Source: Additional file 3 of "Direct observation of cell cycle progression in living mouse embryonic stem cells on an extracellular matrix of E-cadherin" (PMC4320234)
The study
The authors made mouse embryonic stem (mES) cells from Fucci2 knock-in mice and filmed them on different culture surfaces, either a coating of recombinant E-cadherin-Fc or a feeder layer of mouse embryonic fibroblasts (MEFs), to study cell cycle progression.

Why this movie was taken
It shows the feeder-layer condition, for comparison with cells on E-cadherin-Fc. Fucci2 mES cells were grown on a glass-bottom dish covered with MEFs. The Fucci2 reporters label nuclei: red (mCherry-hCdt1) in G1, green (mVenus-hGem) in S/G2/M. The MEFs are not described as carrying the reporters. Single panel: fluorescence over a grey transmitted-light (DIC) image, from an LCV110 incubator microscope. Images were taken every 30 min; the printed clock (apparently h:min) runs from 00:00 to 23:30, while the caption says 23.3 h. Scale bar 100 µm.

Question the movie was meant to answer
How do Fucci2 mES cells grow, arrange themselves and behave on a MEF layer over about a day, and what can be seen of their Fucci signal?

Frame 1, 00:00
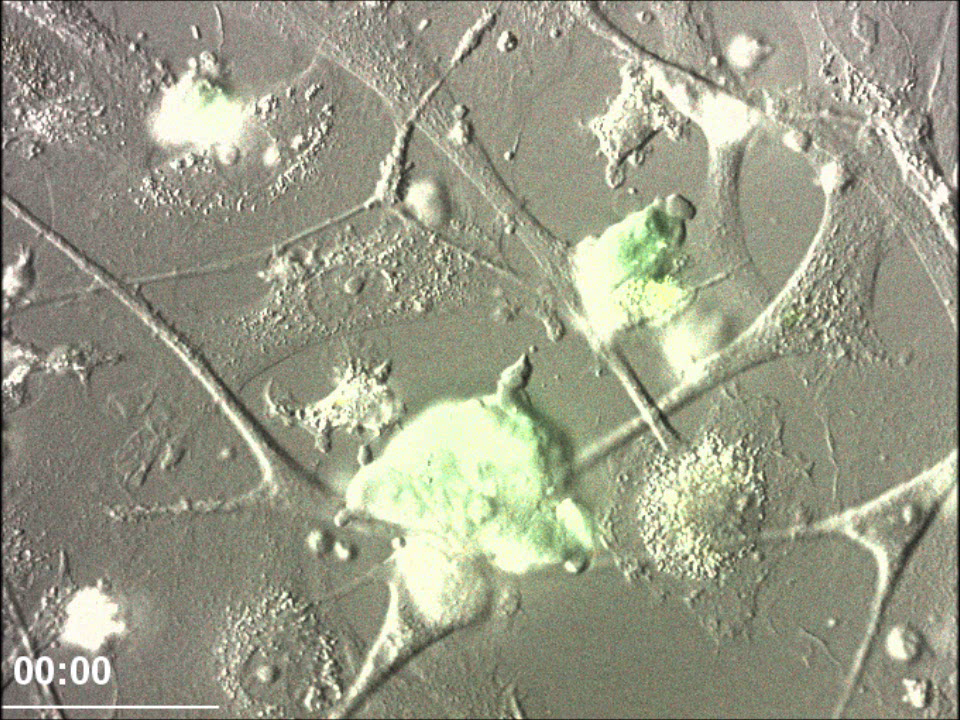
Mouse ES cells are growing here as compact, domed colonies on a sparse layer of fibroblasts. E-cadherin holds ES cells tightly to one another, while feeders generally supply adhesive matrix and factors such as LIF that support self-renewal. The Fucci2 reporters follow opposing waves of proteolysis: SCF-Skp2 destroys mCherry-hCdt1 once S phase begins, and APC/C destroys mVenus-hGem from late mitosis through G1. Pluripotent cells typically have a very short G1, so most should carry hGem at any moment. The movie asks how colonies grow and arrange themselves on feeders, and whether cell cycle phase can be read inside them.

At the start, the largest colony spans roughly 110 µm with a smooth, rounded upper margin, as expected when cell-cell adhesion dominates over spreading. A smaller colony sits on fibroblast processes nearby. Both carry diffuse mVenus-hGem signal, consistent with many cells in S/G2/M, but stacked cells and near-saturated brightness hide individual nuclei, so G1 cells could be masked. The fibroblasts are thinly spread, with granular cytoplasm around their nuclei and long, cable-like processes, some reaching the colonies. The small, very bright clumps elsewhere could be tiny colonies or rounded, dying cells; one frame cannot decide.

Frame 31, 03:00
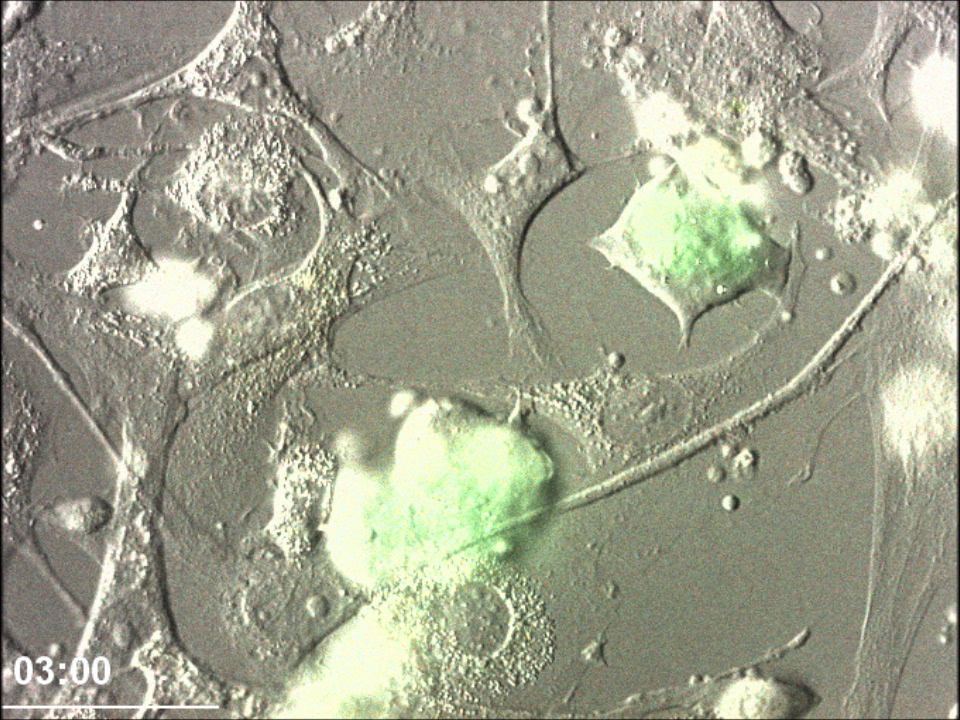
The feeder layer is proving highly mobile, and the ES colonies are reshaping mechanically while staying cohesive. Within the first half hour the large colony rounds up, as cortical tension and E-cadherin adhesion would favour; it then bulges on one side and is lobed by 03:00, through rearrangement, division or contact with neighbours. A fibroblast process that reaches it by 01:00 draws out into a taut, thin cable, suggesting sustained pulling.

The smaller colony puts out a pointed protrusion by 01:00, is compact again at 02:00, then becomes four-cornered with concave edges. That shape implies actomyosin contraction between a few adhesions. The neighbouring fibroblast has retracted its long tail and moved off, so the earlier description of this colony sitting on fibroblast processes no longer holds: it lies largely in a gap, apparently gripping the dish, unless its thin skirt is an underlying fibroblast.

mVenus-hGem persists in both colonies, but single nuclei remain unresolved. No division or clear growth is visible, unsurprising over three hours.

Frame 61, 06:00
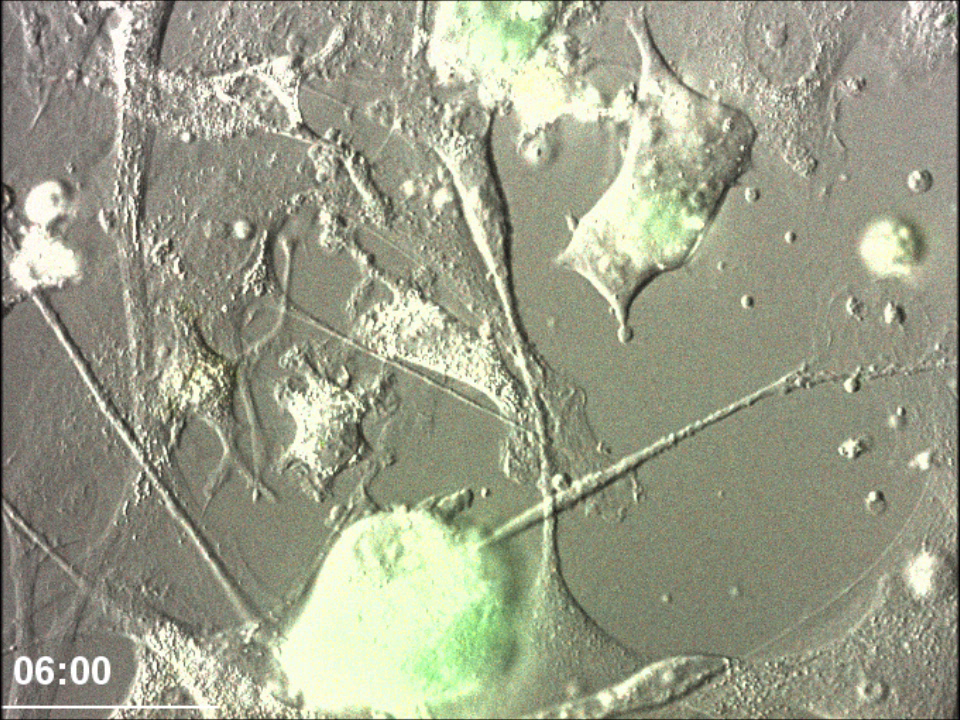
The smaller colony has most likely just been through mitosis. It pulls in most of its corners, is clefted by 03:30 and separates into rounded lobes by 04:00, including a smooth adjacent pair, each about 28 µm across. Single ES cells in the companion E-cadherin-Fc movie divide into spheres of about 30 µm by the printed bar, so this colony probably holds only a few cells. Its mVenus-hGem falls to about a quarter between 03:30 and 04:00 and to a tenth by 04:30, while the large colony keeps at least 70%, so focus or exposure cannot explain the loss. APC/C-driven destruction at mitotic exit fits. Endogenous geminin persists in G1 of mouse ES cells [PMC3083515], but this reporter evidently does not. Chromosomes are not resolved and no hCdt1 signal confirms G1.

The cells then flatten and respread with ruffled, pointed edges. By 05:00 one nucleus-sized hGem patch is back, perhaps in a neighbour that did not divide.

The large colony shifts away and apparently merges with the bright clump alongside, rounding into one dome by 06:00. E-cadherin adhesion and surface tension favour such coalescence, so its enlargement need not mean proliferation. A granular, feeder-like cell touches it at 04:00–04:30 but separates, whereas the fibroblast cable stays attached and straight, suggesting persistent tension.

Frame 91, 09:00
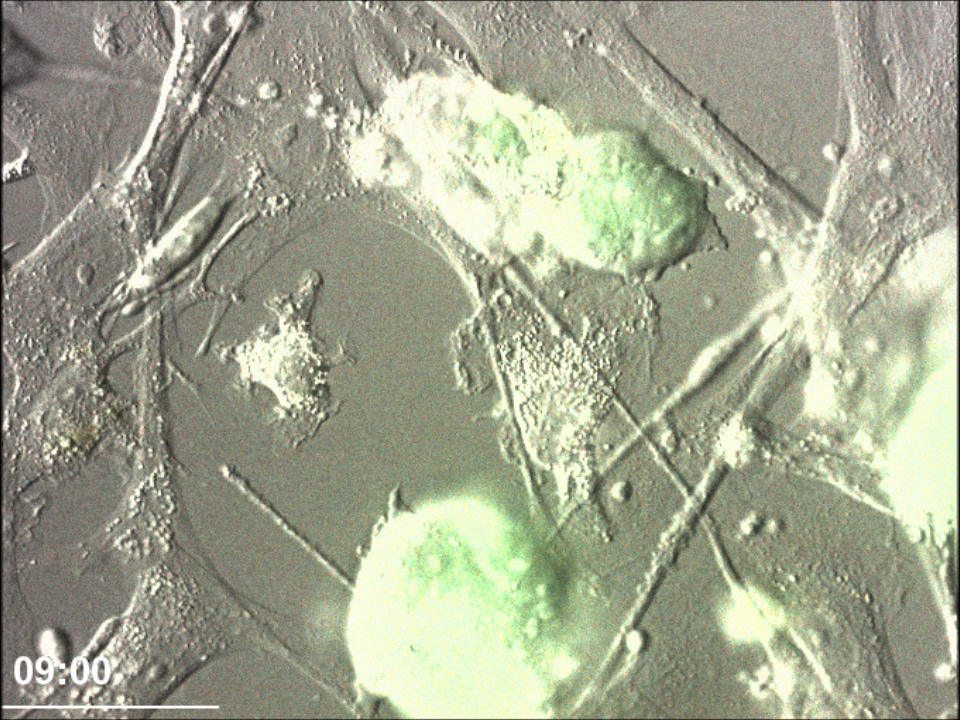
The smaller ES colony regains mVenus-hGem, re-compacts and joins a neighbouring colony, so cohesion is again winning over spreading. It stays angular, with a pointed tail, until about 07:30, then pulls in its corners and domes up by 08:00. It meets the neighbour through the bright clump between them at 08:00–08:30, and by 09:00 they form one bilobed aggregate. Actomyosin contraction and new E-cadherin contacts probably drive this; the clump may include dying cells trapped in the junction.

mVenus-hGem, local at 06:00, roughly doubles by 07:30, before the colony domes, and fills most of the compacted lobe by 09:00. Stacking of cells in the light path can therefore explain only part of the rise. Re-accumulation as newly divided cells enter S phase fits well, since G1 in mouse ES cells is estimated at 2–4 h [PMC3083515], but nuclei are too crowded to show whether the cells do so together.

The large colony remains a bright dome. Feeders keep remodelling around it: a granular cell touches it, then crawls toward the fused pair, and a process on its opposite flank loses its far anchorage. Another large hGem-positive colony moves into view with fibroblasts, so aggregation and migration, more than proliferation, are reshaping the culture.

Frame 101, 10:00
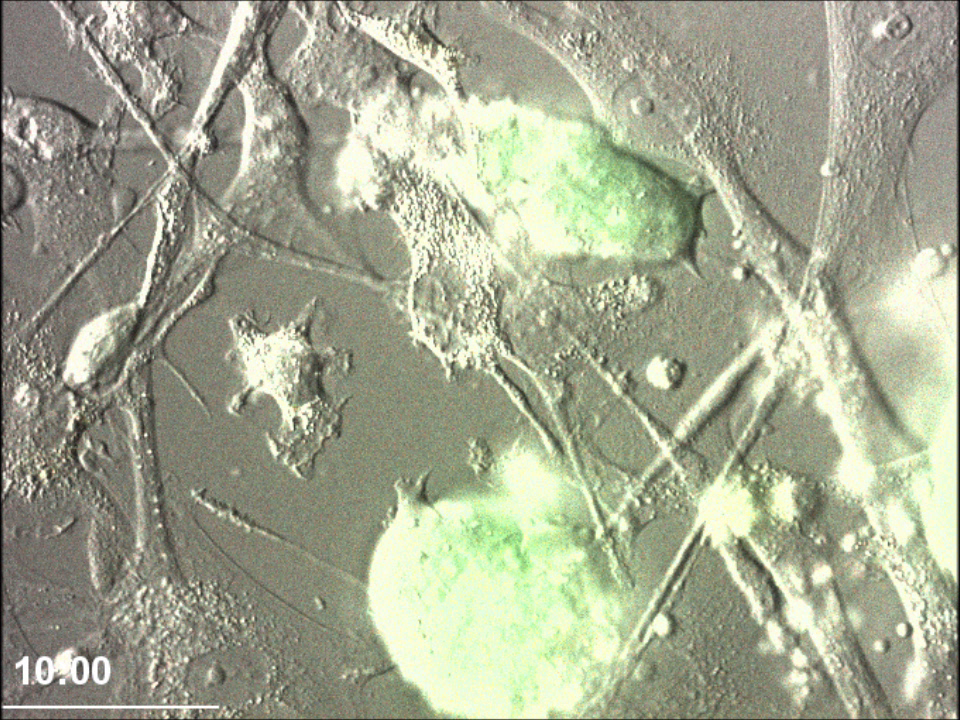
The fused ES pair is consolidating: the notch between its lobes fills in, and by 10:00 its exposed side has a nearly continuous, smooth margin. Expanding E-cadherin contacts and cortical tension would produce this, while short spikes at the free end, renewed as it pulls inward, suggest a few remaining adhesions. mVenus-hGem now spreads across the former junction, more likely because cells intermix or overlap than because they enter S phase together. No hCdt1 nuclei can be made out.

A granular, feeder-like cell crawls up against the pair, mostly by 09:30, trailing long processes toward the large colony. Below it, a bright clump travels about 50 µm along a fibroblast process and meets another rounded body where processes cross, so feeder traction may help gather clusters. The clump's identity, living ES cells or dying ones, remains unclear.

The large colony gains a blurred bud by 09:30, perhaps cells rounding up, joining or being extruded. The process on its opposite flank thins near the colony by 10:00, suggesting its attachment is weakening.

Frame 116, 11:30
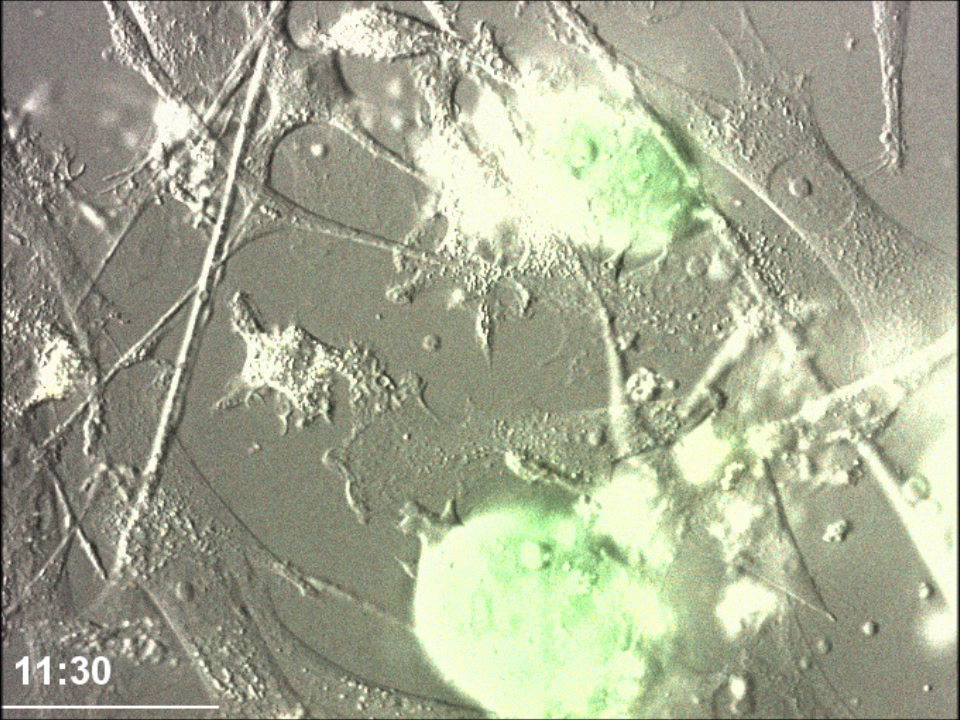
Feeder traction is crowding the ES clusters together, while the colonies stay cohesive. The granular, feeder-like cell drops its trailing processes toward the large colony by 10:30, contracts against the fused pair by 11:00, and by 11:30 respreads along its border with ruffled edges. The pair shortens and ends up pressed against a straight fibroblast process. Its mVenus-hGem is now plainest on that side, but glare from overlapping cells prevents reading this as a loss of S/G2/M cells.

The large colony shifts roughly 20 µm. The process I thought was detaching from its flank remains connected, so that adhesion has held. Its bud separates into rounded bodies along the side facing the travelling clump, narrowing the gap between them. Nearby, a few small bodies turn lumpy and grape-like, probably dying cells, though the larger clumps remain ambiguous.

A thin fibroblast sheet spreads into the gap between the colonies from 11:00. No division or hCdt1-positive nucleus can be resolved.

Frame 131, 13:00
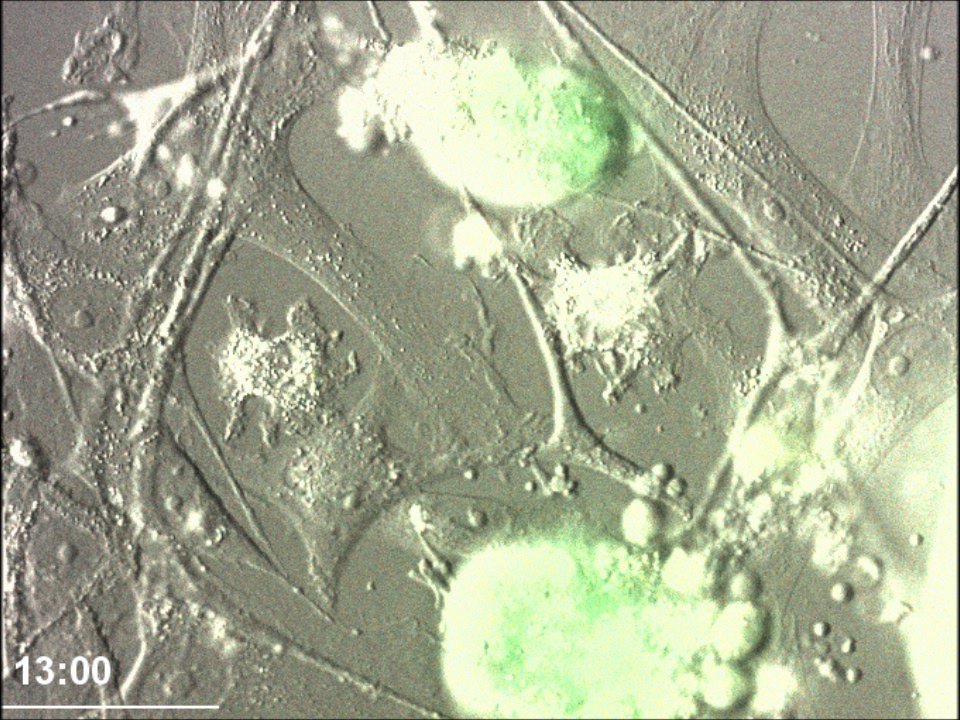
The fused ES pair rounds up as a granular, feeder-like cell crawls out from along its border. This cell spreads away from the colony at 12:00, leads with a broad ruffled lamella at 12:30, and by 13:00 has detached and contracted into a star-shaped body held by a few adhesions. The pair it leaves behind is ovoid and smooth along that side, so much of the ragged margin at 11:30 was probably feeder. Losing that traction would let cortical tension and E-cadherin adhesion set the colony's shape, though rounding could itself have helped break the contact.

mVenus-hGem stays plainest at the same end of the pair, but glare still masks the rest, and no hCdt1 nuclei are resolved.

Along one flank of the large colony, smooth spherical bodies appear, about 20–27 µm across. That is close to the size of the rounded lobes the smaller colony formed at 04:00, so these are probably whole rounded cells; mitotic rounding is as plausible as shedding or death, and their brightness hides whether hGem has been lost. The much smaller bodies scattered beyond them look more like debris of dying cells. Thin fibroblasts meanwhile spread through the gap, their edge drawn into a concave arc facing this colony, consistent with tension between adhesions.

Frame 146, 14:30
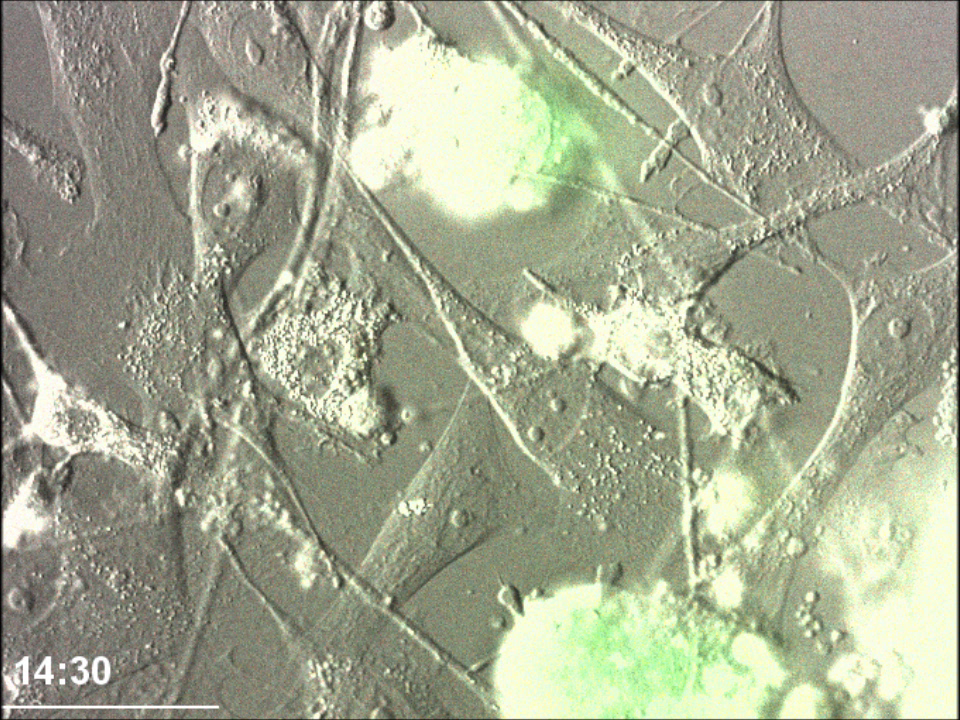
The feeders are rebuilding the gap between the ES colonies while the colonies stay cohesive. By 13:30 the star-shaped granular cell stretches into a bridge to the clump beside the large colony, then settles there, broadening into ruffled lobes. The concave fibroblast arc pulls back from the large colony. Thin, granule-studded lamella occupies the gap by 14:00, and by 14:30 a fibroblast beside it narrows into a straight-sided fan, consistent with actomyosin tension between new adhesions. The process below the fused pair lets go, and its bright clump ends up against the granular cell, probably dragged by recoil or traction.

Another granular cell rounds up, meets a cluster of small spheres at 14:00, then respreads with one bright body at its edge; engulfment is possible but unresolved.

The fused pair's outline turns lumpy again, so its smooth ovoid was transient. The large colony shifts about 25–30 µm, and a sphere beside it joins its margin at 13:30, so some spheres may be reincorporated rather than shed. mVenus-hGem persists in both, without resolvable hCdt1 nuclei.

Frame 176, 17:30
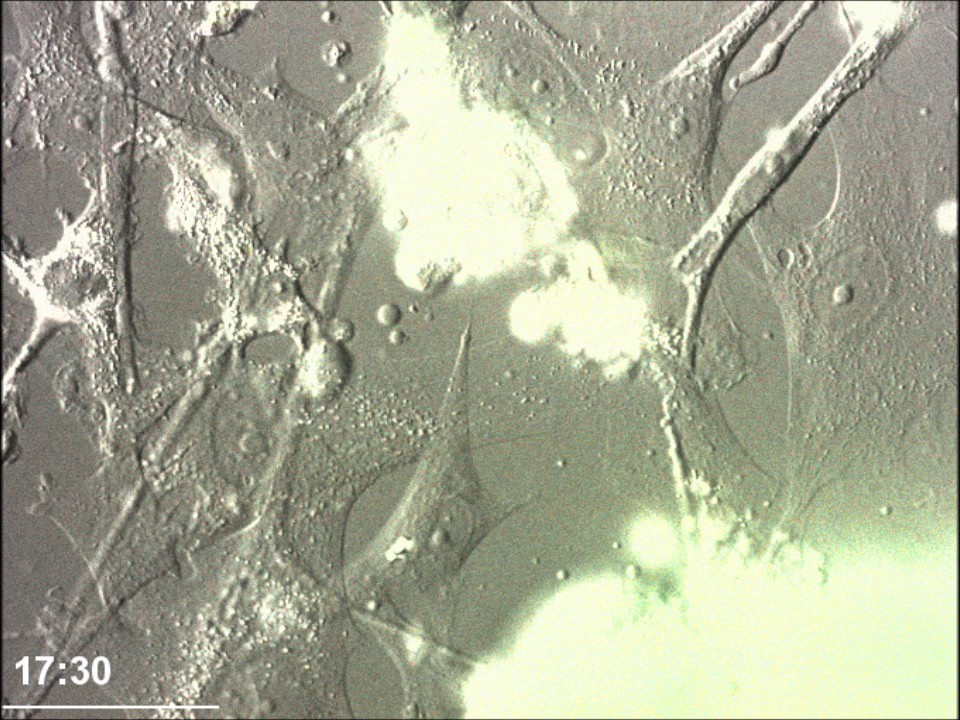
The ES aggregates are consolidating by contact. The neighbouring large colony pushes in against the original one from 15:00, the boundary between them fills by 16:30, and by 17:00 they share one continuous margin. E-cadherin-driven fusion is likely, but saturated glare could hide a remaining seam, and the enlarged bright area is no measure of proliferation.

The fused pair becomes angular and draws out a neck by 17:00, while its opposite side advances roughly 40 µm and meets the granular cell and its attached clump by 17:30. The approach is the colony's: the clump stays close to where it was. The granular cell meanwhile lets go of its long tethers; a knobbed process shortens into the clump between 15:30 and 16:30, and a beaded strand crossing the gap is gone by 17:00. The cell then draws in its spikes and loses its granular texture, becoming a smooth, bright body, as expected of a feeder-like cell rounding after losing anchorage.

The other granular cell elongates, leaving its bright body as a sphere still attached outside it at 17:30, which weakens the earlier engulfment idea. The fan-shaped fibroblast narrows to a spindle, while another bundles into a thick cable. Saturated colonies now conceal any regional mVenus-hGem pattern, and no hCdt1 nuclei are resolved.

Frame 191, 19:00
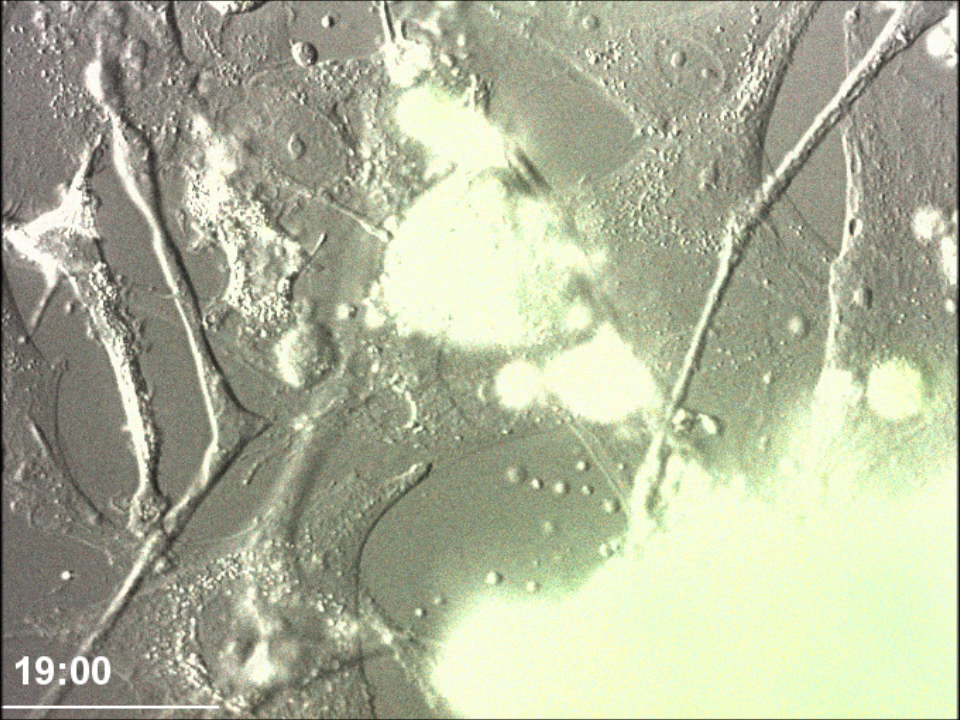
Tension running through the feeder layer is straightening its processes while the ES aggregates draw closer together. The thick fibroblast cable, kinked at 17:30, aligns with the process reaching the large colony, and by 19:00 the two form one thin, nearly straight strut, as expected if actomyosin pulls between anchored ends. The spindle-shaped fibroblast loses its raised tip, swings over by 18:00 and is no longer recognizable at 18:30; it probably contracted into the bright, blurred mass nearby.

The fused pair shifts roughly 25–30 µm toward the large colony, whose margin also advances. A waist now separates the pair's round main dome from its neck, so stretching competes with rounding. The contracted granular cell beside it smooths further into a compact wedge, still notched where it meets its round partner and the pair. Since it came from a feeder-like cell and shows no hGem of its own through the glare, this contact need not be ES colonies adhering.

The other granular cell's bright sphere stands apart by 19:00, further weakening engulfment. Saturated mVenus-hGem still hides cell cycle phase, and the colony's advance cannot be separated into growth, spreading or displacement.

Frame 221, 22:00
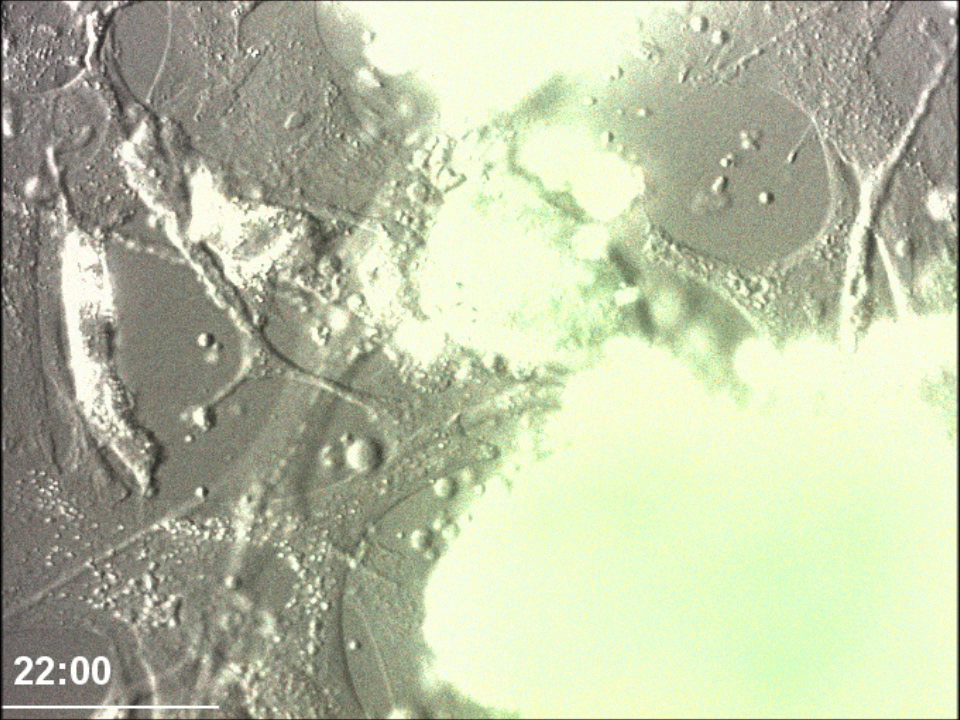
The aggregates enter a rapid phase of joining. The wedge formed by the contracted granular cell and its round partner become one clump by 19:30; the clump meets the large colony at 20:00–20:30 and is no longer distinct by 21:00. Whether it is absorbed or simply overgrown is unclear, because it probably includes a feeder-like cell. Rounded bodies near the strut also disappear into that colony's margin, which advances about 40–85 µm, most where the clump joins it. Another large colony arrives beside the fused pair and covers its neck, so much of the apparent enlargement is recruitment, not proliferation.

The pair's dome becomes more textured and less saturated at 21:00–21:30 and is brightening again by 22:00. Its mVenus-hGem tint does not fall with the brightness and no hCdt1 nuclei appear, so flattening or overlying feeder is likelier than entry into G1.

Feeder anchorage turns over: a spindle fibroblast loses its lower cable by 20:00, probes toward the large colony by 21:00, then thins into a Y. Lamella fills the gap below the pair, while beyond it the feeder sheet opens a smooth-edged hole, consistent with contractile tension.

